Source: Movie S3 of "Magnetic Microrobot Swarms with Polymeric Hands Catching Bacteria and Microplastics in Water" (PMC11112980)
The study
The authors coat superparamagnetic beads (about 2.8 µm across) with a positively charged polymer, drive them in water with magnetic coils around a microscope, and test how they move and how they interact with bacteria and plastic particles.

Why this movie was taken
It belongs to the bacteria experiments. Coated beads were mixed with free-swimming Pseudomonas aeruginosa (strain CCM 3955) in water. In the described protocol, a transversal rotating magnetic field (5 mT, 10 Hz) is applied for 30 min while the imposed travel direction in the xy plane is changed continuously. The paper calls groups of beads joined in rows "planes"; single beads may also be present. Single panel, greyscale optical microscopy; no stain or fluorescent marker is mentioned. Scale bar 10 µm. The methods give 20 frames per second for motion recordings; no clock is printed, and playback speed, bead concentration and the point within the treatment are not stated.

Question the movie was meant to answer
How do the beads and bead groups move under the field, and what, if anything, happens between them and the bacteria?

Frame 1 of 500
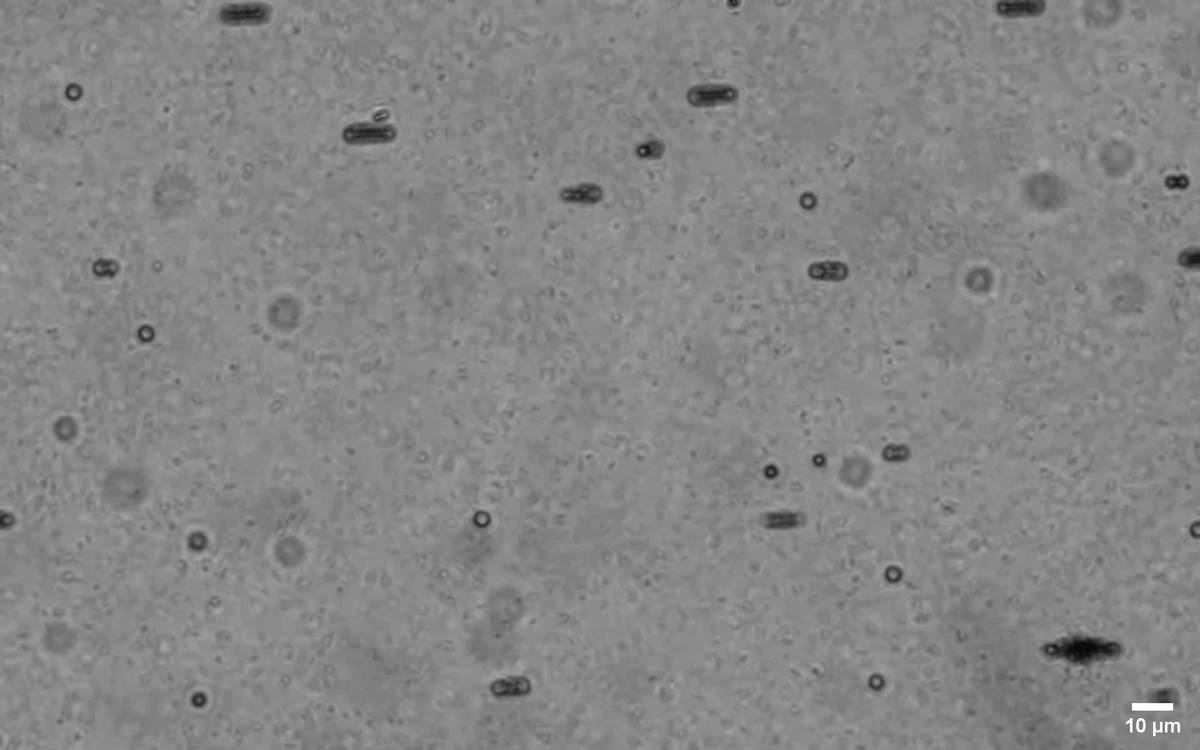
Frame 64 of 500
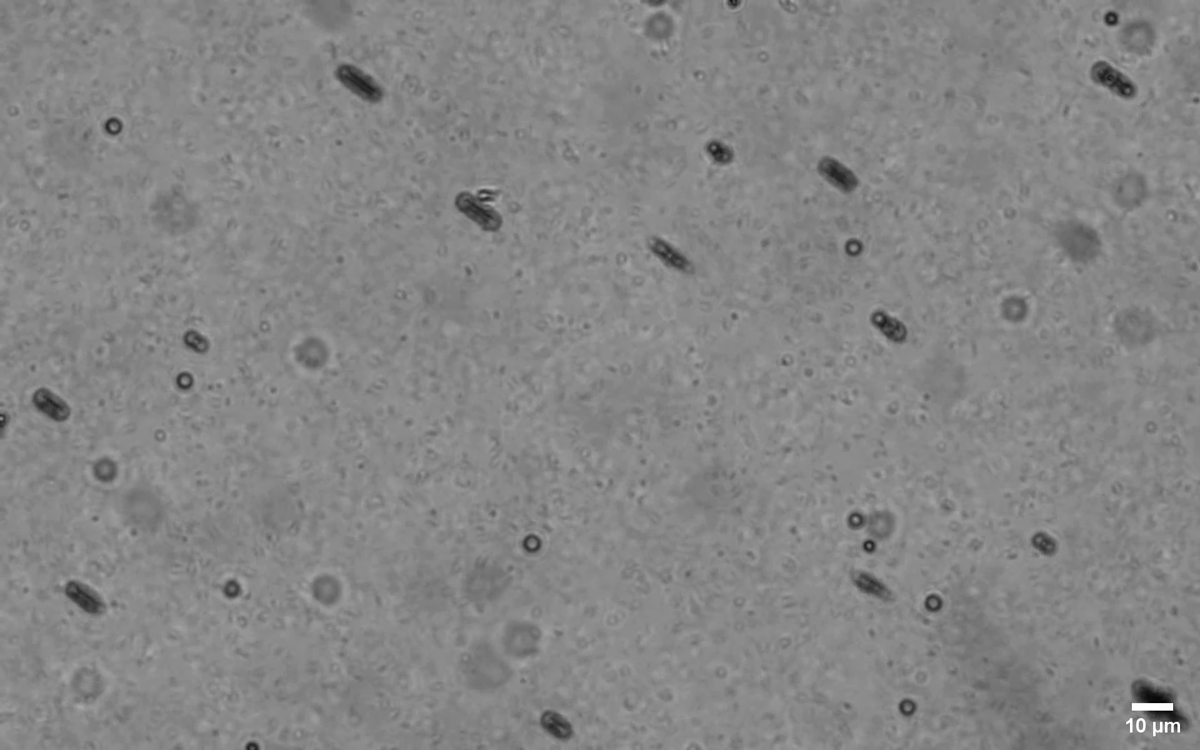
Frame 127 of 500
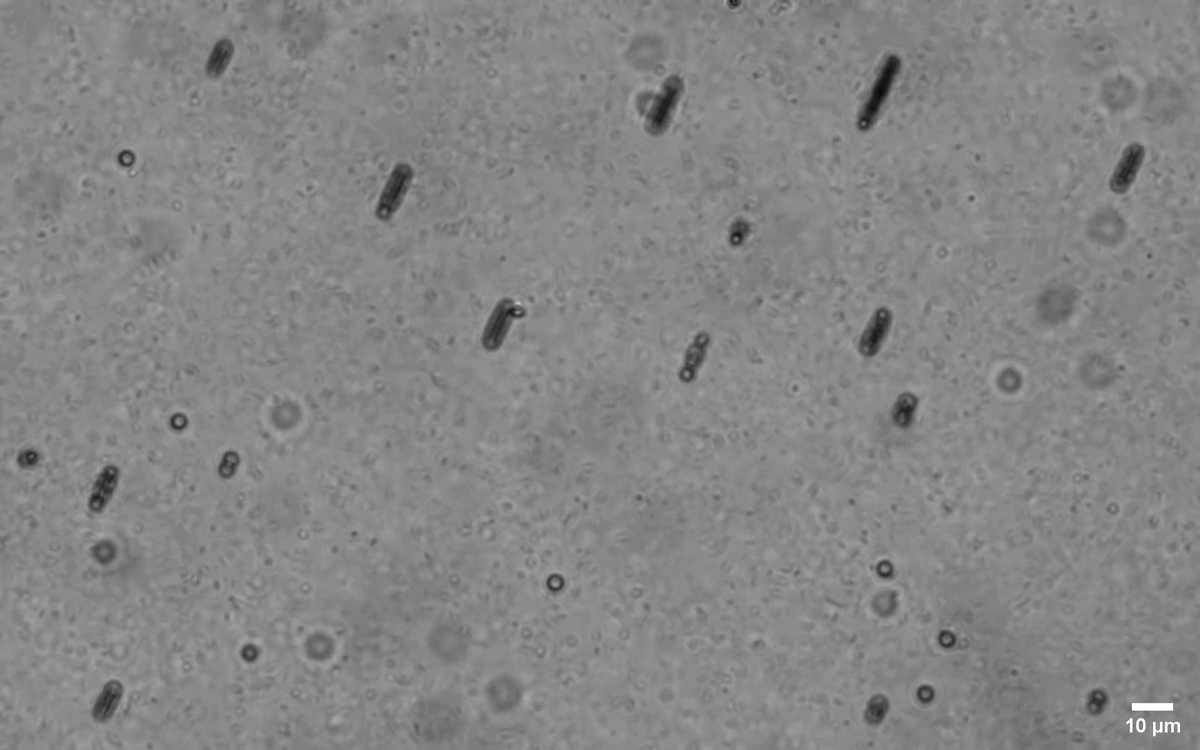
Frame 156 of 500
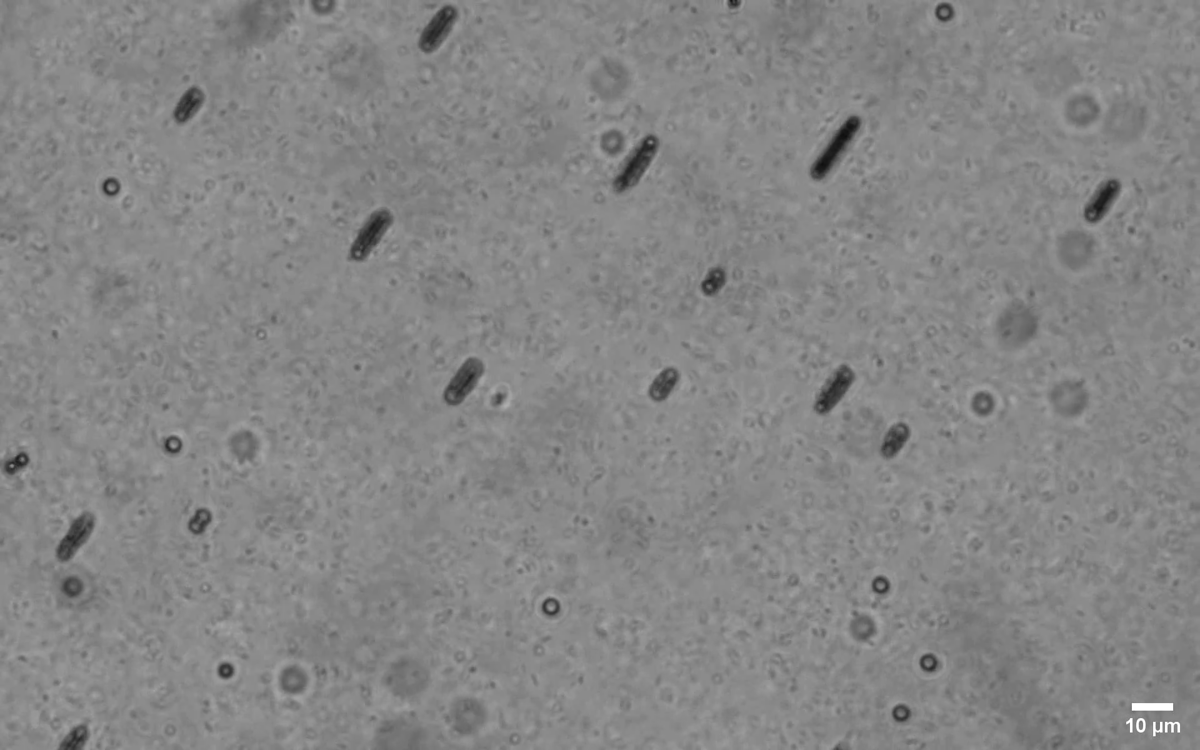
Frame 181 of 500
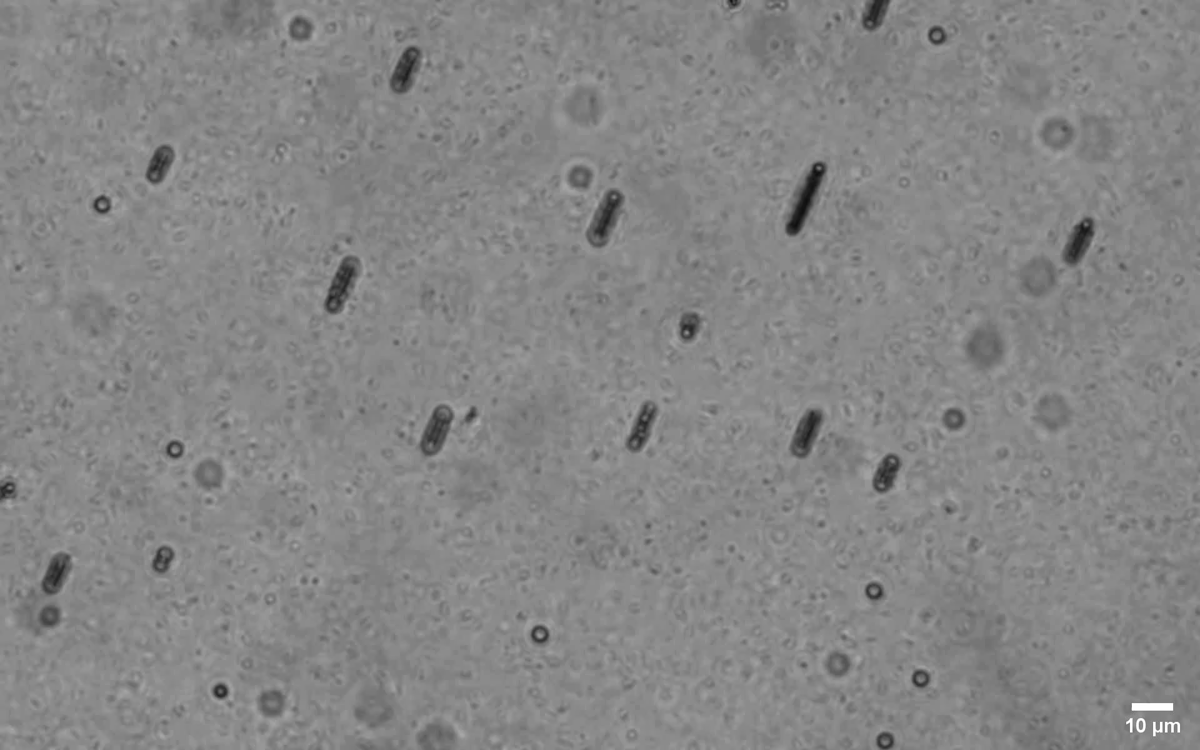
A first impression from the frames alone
Bead pairs never appear end-on, which simple end-over-end tumbling predicts they sometimes should. Seen: in the sampled frames where a pair can be followed, it keeps two lobes along the shared field axis and is not seen shrinking to one bead. The four-bead row behaves similarly: it goes from a line of roughly 14 µm to a compact form of roughly 7-8 µm, but not to one bead width. Established: a dimer turning fully in a vertical plane projects to a single bead twice per turn. Inference: exposures may average over much of a turn, the dimer may be sampled at a nearly fixed phase, the rotation may be tilted or incomplete, or the row may fold into a two-row plane rather than stand upright. The notes explained every length change by end-over-end turning; this is a direct challenge to that reading.

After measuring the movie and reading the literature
Tumbling bead pairs probably look frozen on camera
In this movie four of four tracked magnetic bead pairs never appear end-on, probably because a 20-frames-per-second camera catches a pair turning 10 times a second in the same pose every time, though this timing cause could not be tested directly.

The cause given here is inferred. Deciding it needs the exposure time or faster filming, and neither was available.

Two beads joined as a pair and turning end over end should, seen from below, shrink to one bead twice in every turn. The first reader noticed that here they never do, and that is correct: in four of four tracked pairs, 0 of 715 pair-frames were as short as a single bead, and the cores stayed about one bead diameter apart (2.8-3.35 µm) without flicker. A similar measurement finds one-bead views where they exist. In movie S2 a pair switches between two beads and one almost every frame; in movie S1 pairs look like one dark bead for tens of frames, and S1's field stop shows that three of those four are pairs.

The likeliest reason is the camera. The authors film at 20 frames per second and use a 10 Hz field. A pair in step with the field turns half a turn between frames, and half a turn leaves a pair looking unchanged, like a wheel frozen by a strobe. The pairs are being driven: they outran single beads in 34 of 34 time windows, 8-15 against 3-5 µm/s. A study of rolling bead wheels warns of this aliasing in its own pair movies and used 400 frames per second.

Several results do not favour this reading. It needs almost exact clock matching and a flat phase by chance. No swap of the two beads between frames was detected, and a three-bead cluster alternates only weakly. Image fits lean slightly toward blur within each exposure in three of four pairs, but against full blur in the sharpest. In S1 the beads sometimes come apart, and the long end-on spells could be pairs that simply stand up. So blur, or pairs that do not turn, remain possible.

The row is a different case. It swings between about 6 and 13.5 µm and never reaches one bead width. The paper's figure shows that such lines are sheets standing on edge, which open out when the vertical field stops. A sheet on edge has no one-bead view, so nothing contradicts rotation; that this row is such a sheet is inferred. Two other small groups repeat every three frames, so they do not share the pairs' rhythm.

The observation is real, and 'fixed phase' or 'averaged exposure' from the reader's list probably explains it. It does not show that pairs fail to turn.

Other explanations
1. EXPOSURE AVERAGING over about a half turn (about 25%). Needs no chance phase. For: in pairs 10, 148 and 16 the full average fits slightly better than or equal to a fixed pose (residual 0.24-0.30 against 0.27-0.33), and partial averaging is best or tied in all 4 pairs. Against: the sharpest pair, 160, fits full averaging worst (0.23 against 0.19 static, 0.17 partial) and has a clear waist; rows show sharp beads in some frames. The fits are crude and ignore defocus. Exposure not found in the passages read.

2. PAIRS DO NOT TURN END OVER END, but lie flat, rock or slide (about 17%). For: constant pose; no bead swap; a flat, nearly still pair in S4; the S1 spells could be standing pairs. Against: pairs travel 2.3-3.6 times faster than singles, and S2 track 6 visibly turns end-on.

3. TILTED SPIN AXIS (about 3%). Would set a lower length limit but still give oscillation unless also strobed or averaged; none seen.

4. Tracking or threshold error: made unlikely by the S1/S2 controls and the raw frames.

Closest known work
PMC4725760 (microwheels, Nat Commun 2016; opened, keyword passages) is nearest. Same: superparamagnetic beads form 2-, 3-, 7- and 19-bead wheels rolling on a surface in rotating fields (10-80 Hz tested); dimer movie legends say apparent spin rate varies 'due to frame rate and temporal aliasing'; filmed at 400 fps. Differs: no bacteria, no exact 2:1 frame-to-field ratio and no frozen-pair statement in the passages read. Left as new: only the count that pairs stay two-lobed in this one movie.
PMC8948265 (microwheel swarms; listing only, a check, not opened): same roller type.
PMC13626079 (superparamagnetic dimer bistability; abstract listing only, checks, not opened): dimers hop between angles in static or reversing fields, not rolling.

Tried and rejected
Odd/even frame difference as a test that beads swap places: no signal above shuffled control in 4 of 4 pairs, but also weak in the three-bead cluster meant as positive control, so it decides nothing. Template fits of static against averaged pairs: slightly toward averaging in 3 pairs, against full averaging in 1, undecided overall. Repeated frames or splices: none. S4 automatic lengths were mixed with plastic beads and were not used.

